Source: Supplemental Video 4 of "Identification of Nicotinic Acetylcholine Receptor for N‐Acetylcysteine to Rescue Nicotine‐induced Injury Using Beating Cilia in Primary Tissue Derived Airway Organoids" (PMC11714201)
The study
The authors grow organoids from bronchial epithelial cells of surgical patients, with the ciliated apical surface facing outward, and use ciliary beating as a readout when the organoids are exposed to smoke, tobacco extract, nicotine or drugs.

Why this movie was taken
It is part of testing how organoids respond to cigarette condensate, here a filtered extract of tobacco leaves soaked in culture medium. Label-free bright-field, no fluorescent marker. Twelve clips play together in a grid: rows are 20% (top), 10% (middle) and 0% condensate (bottom, control); columns are 0, 3, 6 and 9 h of treatment. Those hours label separate recordings, not a running clock. The methods give 100X oil, 50 ms exposure, 1 ms intervals for 10 s per organoid; playback speed here is not stated. The analysis software aligns images to the first one; whether the clips shown were aligned is not stated. Red outlines mark two panels (20%, 6 and 9 h); their meaning is not explained. Scale bar 25 µm per the caption, not evident in the frames supplied.

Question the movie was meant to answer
Does ciliary beating differ with condensate concentration and treatment time, and if so, how?

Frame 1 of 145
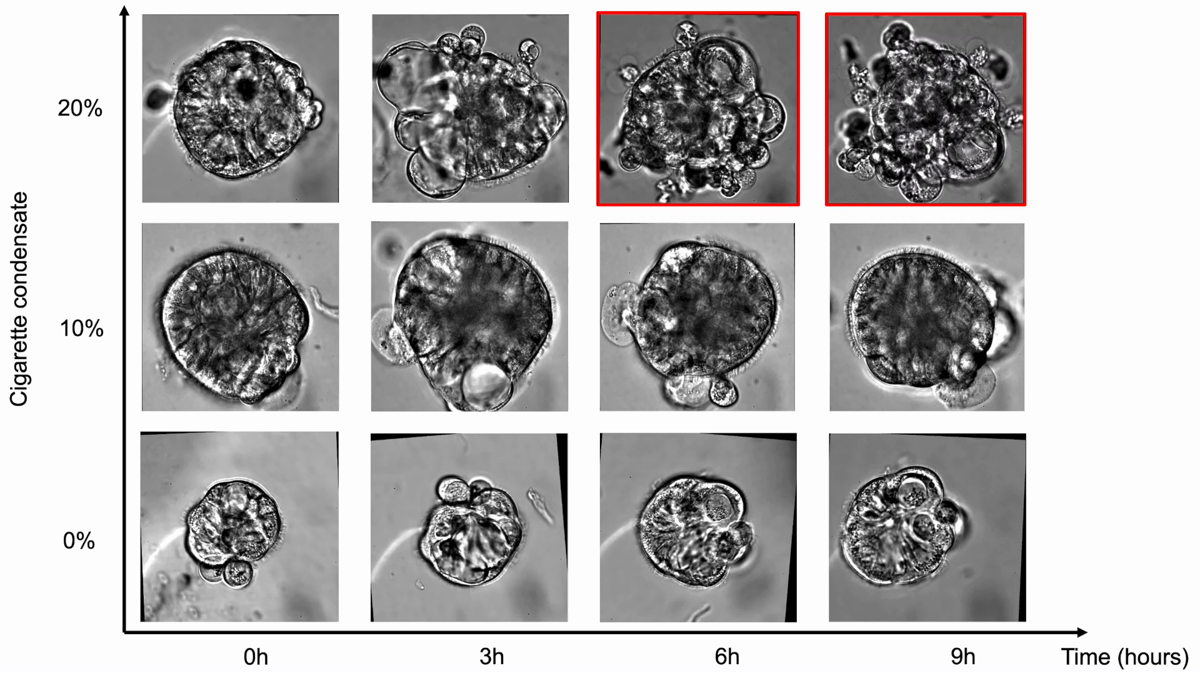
Each organoid is a ball of bronchial epithelium turned apical side out, so its multiciliated cells beat into the surrounding medium. Normally, dynein motors slide the microtubule doublets of each axoneme, using ATP, and coordinated strokes carry mucus out of the airway; a free-floating organoid can instead be turned by its own cilia. The experiment asks whether tobacco extract alters that beating directly or by damaging the cells that power and anchor the cilia.

A still frame cannot show beating, but it shows the state of the epithelium. At 10%, the wall remains continuous, with radially arranged cells and a fine ciliary fringe at every time point, although pale, swollen sacs bulge from it. At 20%, the organoid is compact at 0 h, carries large clear blisters at 3 h, and is ringed by rounded, granular cells or fragments at 6 and 9 h, yet short rows of cilia still stand on its intact stretches even then. This suggests loss of volume control and adhesion, probably with cell death, though no viability marker confirms it, but not wholesale loss of cilia. Controls keep a mostly smooth outline yet also bear rounded cells and vacuole-like spaces, so some shedding is not extract-specific. The slanted control borders suggest image rotation, so alignment may be hiding whole-organoid turning.

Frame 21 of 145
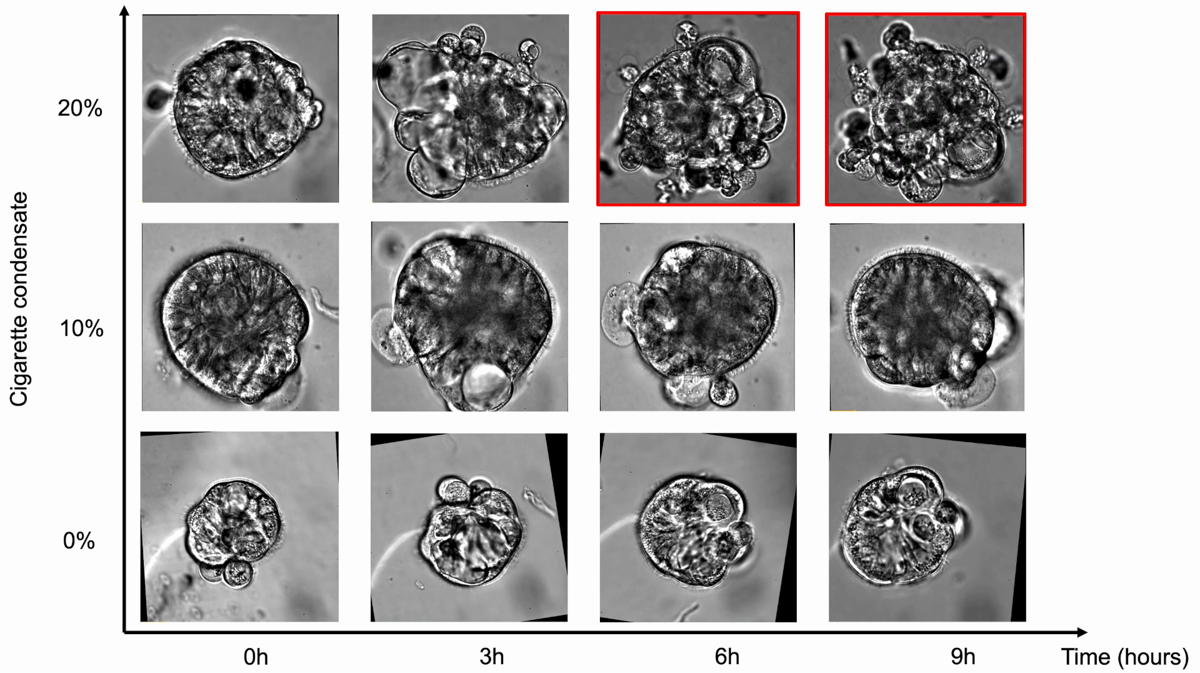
The cilia are beating on every organoid except the two most heavily exposed. Between successive images the fringe keeps changing while the wall beneath it barely moves: in patches on the controls, along roughly half of the outline at all four 10% time points, and around most of the 20% organoid at 0 h. At 20% and 3 h, beating is confined to two arcs, together about a third of the outline, with blistered wall elsewhere; one arc shakes a rounded cell attached beside it. At 20% and 6 and 9 h nothing in the fringe moves, although cilia still stand there. They are therefore attached but immotile, which points to failed power, control or motors, or to cells already dying, and not to shedding of cilia.

The untreated organoids also turn as whole bodies: their fields tilt by 3-5° at 3, 6 and 9 h and about 1° at 0 h while alignment holds the organoid upright. The likely motor is ciliary thrust that does not cancel around the body. The 10% organoids do not turn despite beating, as some healthy nasal spheroids beat without rotating [PMC5364668], so turning is not the measure of beating. Frequency stays open, because these frames sample the strokes too sparsely.

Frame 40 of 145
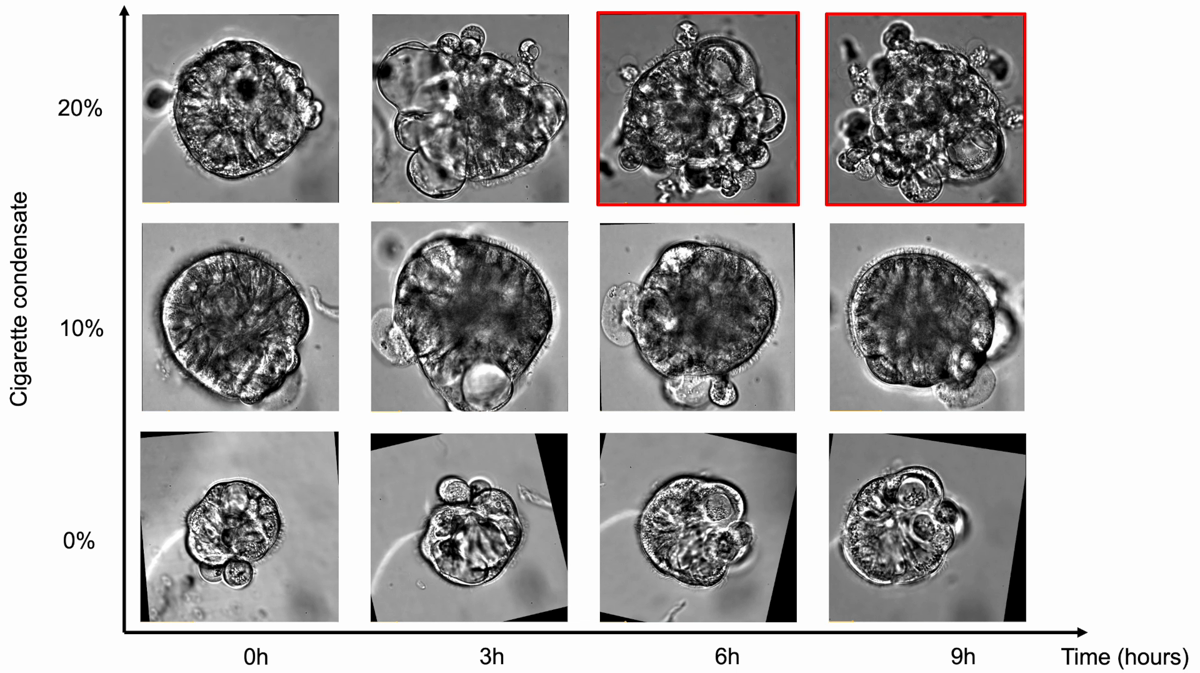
The control organoids are still turning under a torque that has neither faded nor reversed. The 3 and 6 h fields tilt by about another 4°, the 9 h field by 3°, and the 0 h field by 1-2°. At this scale drag stops rotation almost at once, so continued turning needs continued force, most probably from the beating cilia. The 0 and 3 h fields tilt opposite to the 6 and 9 h ones. Rotation therefore has no fixed sense here, probably because net torque depends on how ciliated patches are arranged and which way up each organoid lies.

At 10%, cilia beat on at all four time points without turning the body; the 6 h organoid only shifts slightly, and a thin empty edge has appeared beside its field. At 20%, the 0 h fringe beats and the two arcs at 3 h keep moving, while the cilia at 6 and 9 h remain still. No new shedding appears, so the arrest was established before these recordings began.

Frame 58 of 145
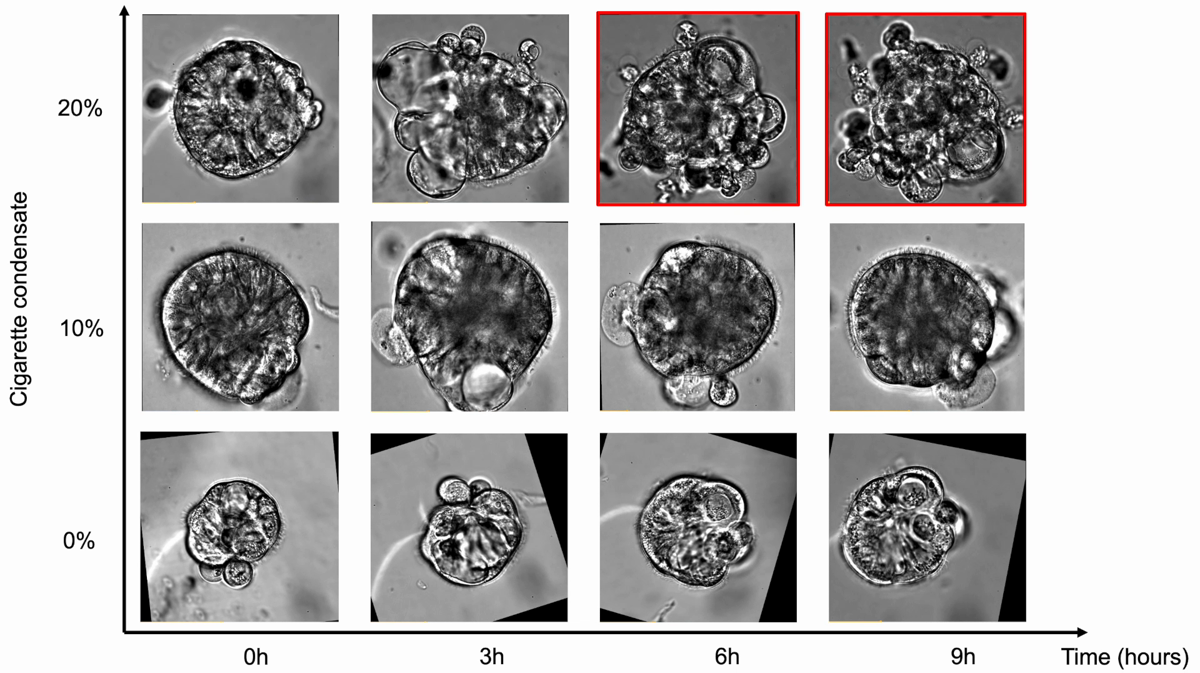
The control organoids keep turning as nearly rigid bodies, so their ciliary coats are probably still delivering an unbalanced drive. The 3 and 6 h fields tilt by about another 4°, the 9 h field by 2-3°, and the 0 h field by about 1°. The fragment beside the 3 h organoid swings round and also tumbles, as if carried in moving medium, while the rounded cells on that organoid keep their places on the epithelium. Those cells are therefore still attached and carried along, not loose debris. Internal vacuoles also stay in view, so the axis of turning lies close to the line of sight, perhaps because the organoids rest on the dish floor.

At 10%, the fringe keeps beating at every time point, 9 h included, so these cilia are motile as well as present; the 6 h organoid's small displacement does not grow into turning. At 20%, beating continues at 0 h and in the two arcs at 3 h. At 6 and 9 h the standing cilia hold the same positions, so they remain immotile.

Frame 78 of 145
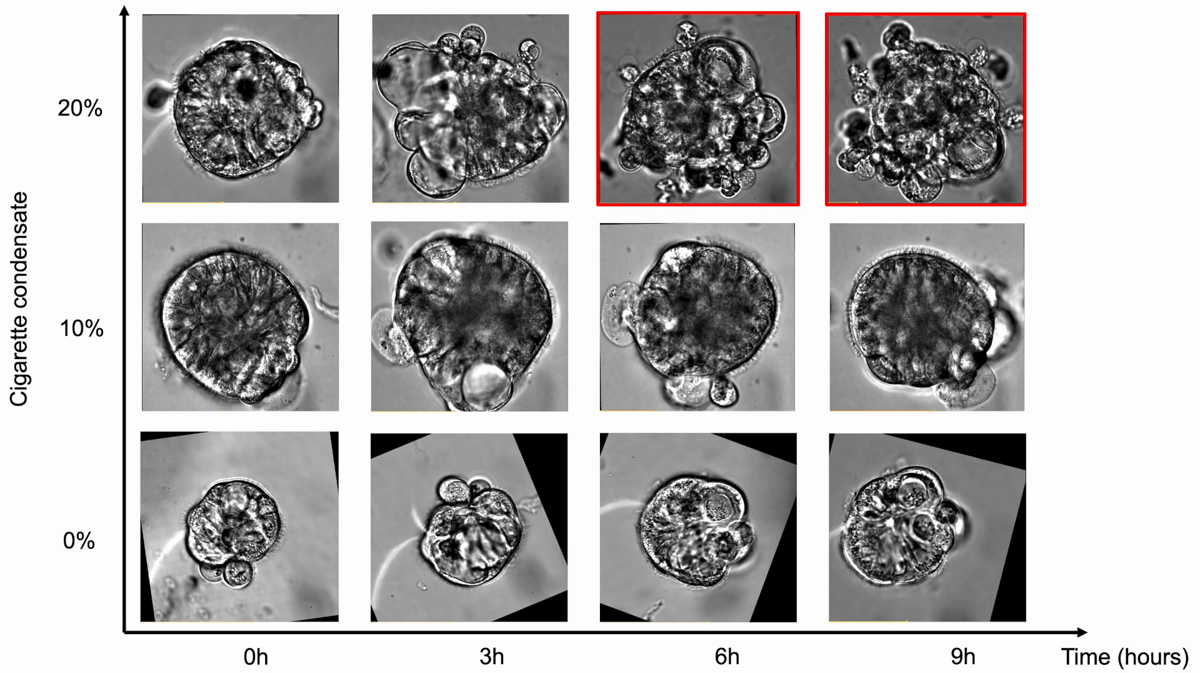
The control organoids keep turning in the same directions as before, so the torque probably supplied by their cilia is still unbalanced and steady. The 3 h field tilts by roughly another 5°, the 6 h field by 4°, the 9 h field by 3° and the 0 h field by 2°. Judged against marks fixed in the field, the 3 and 6 h organoids also slide sideways by about 4% of their diameter. The fragment below the 6 h organoid hardly moves in the field meanwhile, so that organoid is travelling and stage drift is an unlikely cause. Unbalanced ciliary thrust can push as well as turn a body.

At 10%, the fringes beat on, but the empty strip beside the 6 h field has switched sides, so this organoid rocks slightly instead of building up rotation; its thrust may be balanced, or its larger body held by the dish. At 20%, beating persists at 0 h and in the spared arcs at 3 h, and is still absent at 6 and 9 h.

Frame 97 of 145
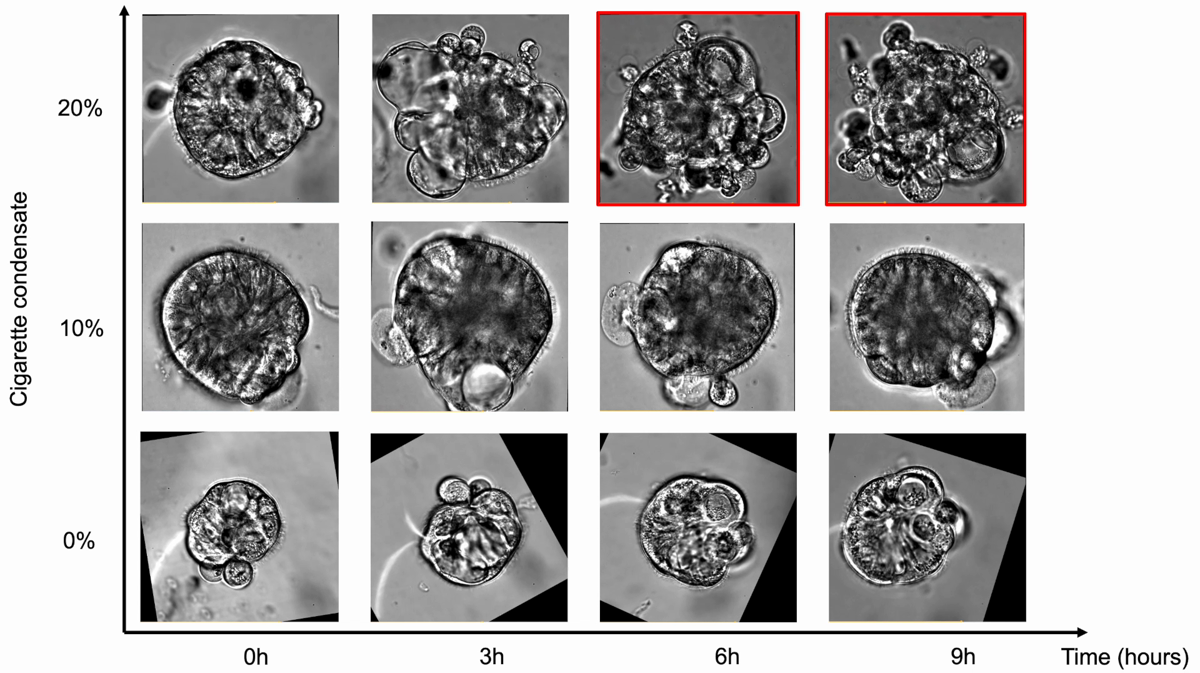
The control organoids keep turning in the same directions at a similar pace, as expected if steady, unbalanced ciliary drive works against viscous drag. The 3 h field tilts by about another 6°, the 6 h field by 4°, the 9 h field by 3°, and the 0 h field by only 1°.

The treated organoids already lacked sustained turning at 0 h, but their cilia were beating there, at 20% as well as 10%. The absence of turning therefore does not come from stopped cilia and more likely reflects organoid size, adhesion or the arrangement of ciliated patches. The slow 0 h control shows that untreated organoids vary too, so turning is a poor proxy for beating.

The fringe itself is the better readout. At 10% it still beats at all four time points, the 6 h organoid shifting back and forth without net rotation. At 20% it beats in two arcs at 3 h and is motionless at 6 and 9 h, where the epithelia show no further breakdown.

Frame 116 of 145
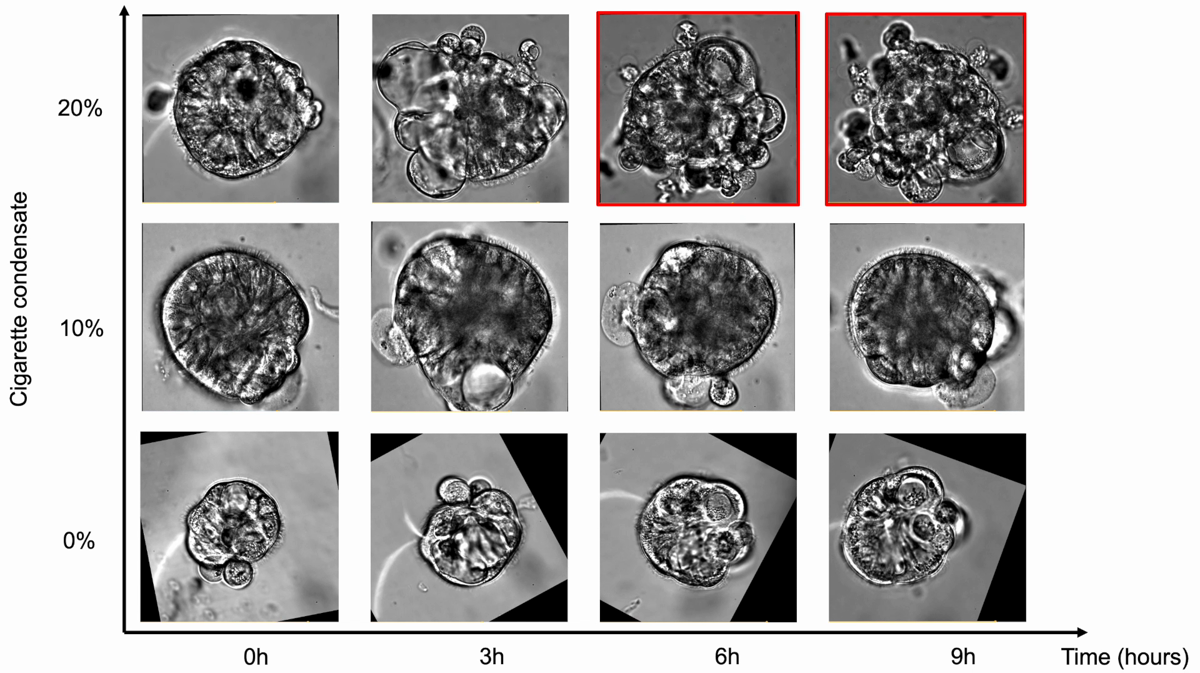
Three control organoids turn on at an even pace: the 6 h field tilts by about another 4°, the 9 h field by 3° and the 0 h field by 2°, so their net ciliary torque has not changed. The 3 h organoid, until now the fastest, is different. After frame 99 its body, its ciliary fringe and the nearby fragment all stop changing at the same moment. Cilia, body and loose debris would not all halt together, so that recording has almost certainly ended on a held frame, and nothing about its beating can be read from here on.

The 10% organoids keep beating at every time point, and the 6 h one only jitters without accumulating rotation. At 20%, beating continues at 0 h and in the two arcs at 3 h. The organoids at 6 and 9 h keep their standing, motionless cilia and attached rounded cells. Their recordings are live, since loose debris near them still shifts faintly, so this stillness is a property of the cilia.

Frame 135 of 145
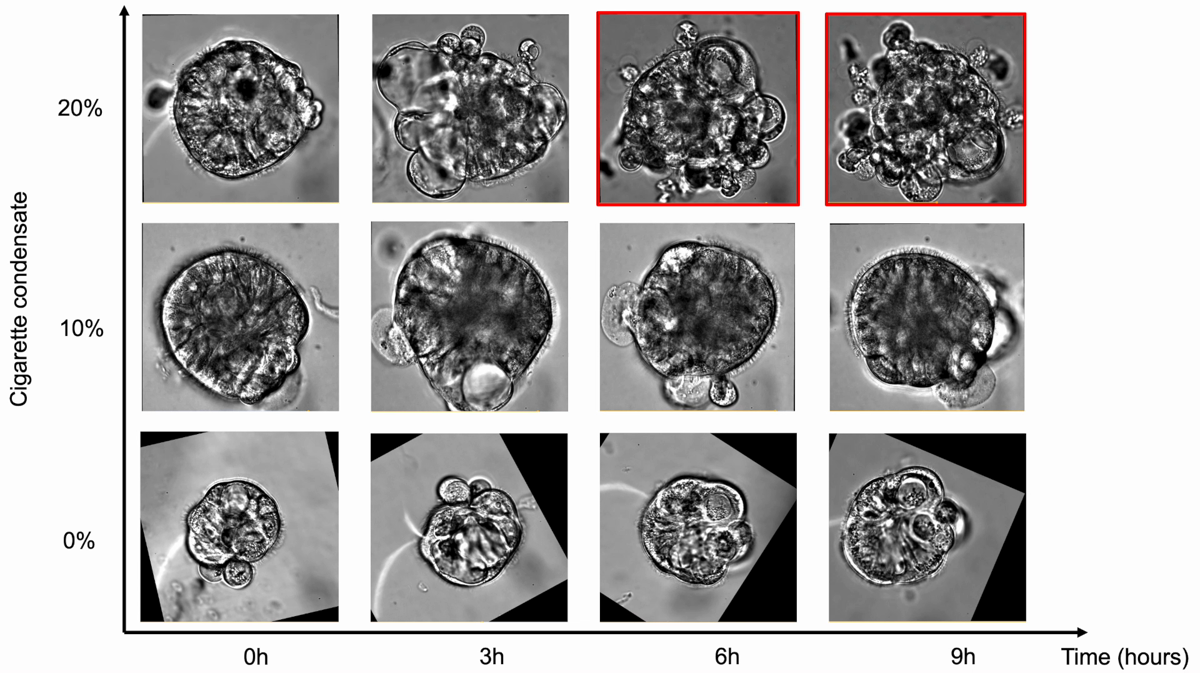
The 0, 6 and 9 h control organoids are still driven around, probably by unbalanced ciliary thrust: the 6 h field tilts by roughly another 4-5°, the 9 h field by 3° and the 0 h field by 2°, in the same directions as before. The 0 h organoid is simply the slowest, turning steadily while its fringe beats. The 3 h control is unchanged in every detail, cilia and debris included, as expected of a held frame.

At 10%, the fringe beats at all four time points without turning the body. Cilia that cancel one another's thrust, or that push against a larger or adhering body, could do this at full frequency. At 20%, the 0 h organoid and the two arcs at 3 h still beat, while the 6 and 9 h cilia stay fixed among unchanged blisters and attached rounded cells. The same epithelium thus shows beating patches beside silent wall at 3 h and only silent cilia later, which suggests patch-by-patch failure if these recordings follow comparable organoids.

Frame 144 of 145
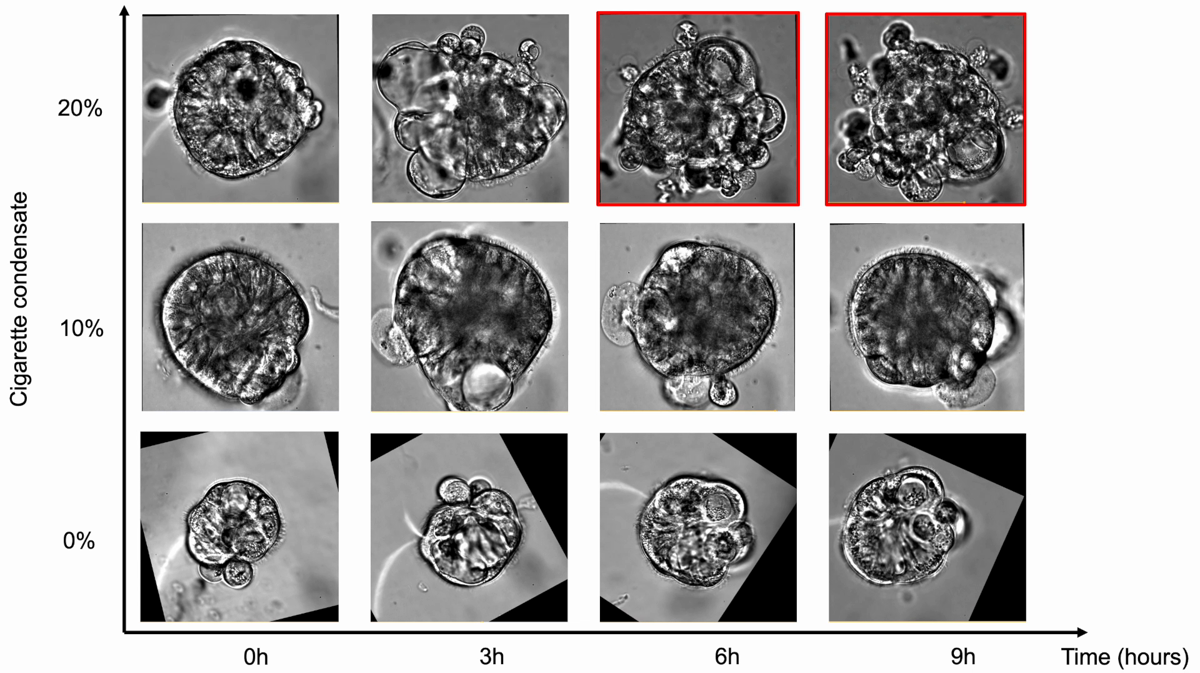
The 0 and 9 h control organoids turn on to the end, each field tilting by about another 1°, so their ciliary drive has not run down. The 6 h field advances by less than 1° and then, from frame 139, stops together with its fringe and its fragment; this recording too has probably ended, as the 3 h one did earlier.

At 10%, the cilia still beat at all four time points and the bodies shift only slightly. At 20%, they beat at 0 h and in two arcs at 3 h, while at 6 and 9 h they stand motionless on an epithelium ringed by blisters and attached rounded cells. No organoid loses or regains beating within its recording. The movie therefore supports ciliary arrest that depends on both concentration and time: complete at 20% by 6 h, partial in extent at 20% and 3 h, and not seen at 10% through 9 h. Cilia survive the arrest, so loss of their power, control or motors, probably in failing cells, explains it better than loss of the cilia. A mere slowing at 10% cannot be excluded, because beat frequency is not resolved.

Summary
Each organoid is an apical-out ball of bronchial epithelium, whose multiciliated cells convert ATP into strokes against the medium. Beating shows as a fringe that changes from image to image over a steady wall. It persists in patches on the controls, along about half of the outline at 10% at every time point, and around most of the 20% organoid at 0 h. At 20% it shrinks to two arcs, about a third of the outline, at 3 h, and is absent at 6 and 9 h, where cilia still stand but do not move.

The untreated organoids also turn, and at 3 and 6 h slide by roughly a fifth of their diameter, probably through unbalanced thrust. Alignment held them upright, so turning appears as tilting fields, reaching about 14° at 0 h, 28° at 3 h, 33° at 6 h and 24° at 9 h. The 0 and 9 h controls turn to the end; the 3 and 6 h recordings hold their last image from frames 99 and 139.

The 20% organoids were blistered at 3 h and ringed by rounded cells or fragments at 6 and 9 h, probably through failing volume control and adhesion. Neither damage nor arrest progressed within any clip.

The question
Yes: beating differs with both concentration and time. Without extract it is present at 0, 3, 6 and 9 h (until the 3 and 6 h recordings end). At 10% it is also present throughout, with no clear loss of beating outline. At 20% it goes from widespread (0 h) to two arcs (3 h) to none (6 and 9 h, frames 1-144). The two outlined panels are exactly the motionless ones, so the outline probably marks arrest. Faint shifts of debris show that these recordings are live.

Turning is not the readout: the treated organoids beat at 0 h without turning, by no more than about 1.5° in any clip, and healthy nasal spheroids may rotate or beat without rotating [PMC5364668]. Beat frequency is not recoverable, because only about 60 distinct images are shown and strokes may be undersampled, so slowing at 10% or in the spared arcs at 20% remains open. One organoid is shown per condition.

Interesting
1. At 20% and 6-9 h the cilia remain attached yet immotile. Airway ciliated cells cluster mitochondria just beneath the apical membrane to supply ATP for beating [PMC10927548], so failed energy supply is one candidate; altered signalling, dynein damage or cell death are others. I am confident of the stillness, not of its cause. In the study's companion movie of smoke-exposed organoids, the fringe is also still at 5 h while most of the epithelium still holds calcein in the stain that follows, so arrest need not wait for widespread death. Imaging ATP, calcium and viability while beating fails, then adding ATP to permeabilised cells, would separate these.

2. At 20% and 3 h, beating arcs sit beside silent, blistered wall. Extract may disable the epithelium patch by patch, or those stretches may never have been ciliated. Confidence is low. Following one organoid continuously from 0 to 6 h, with a cilia stain at the end, would tell.

3. The control organoids turn in opposite senses: 0 and 3 h one way, 6 and 9 h the other. Net torque may depend on ciliary patch arrangement or on which way up an organoid lies. I am fairly sure of the turning, less of its motor. Unaligned recordings with a dynein inhibitor, and mapping of ciliary polarity, would test this.

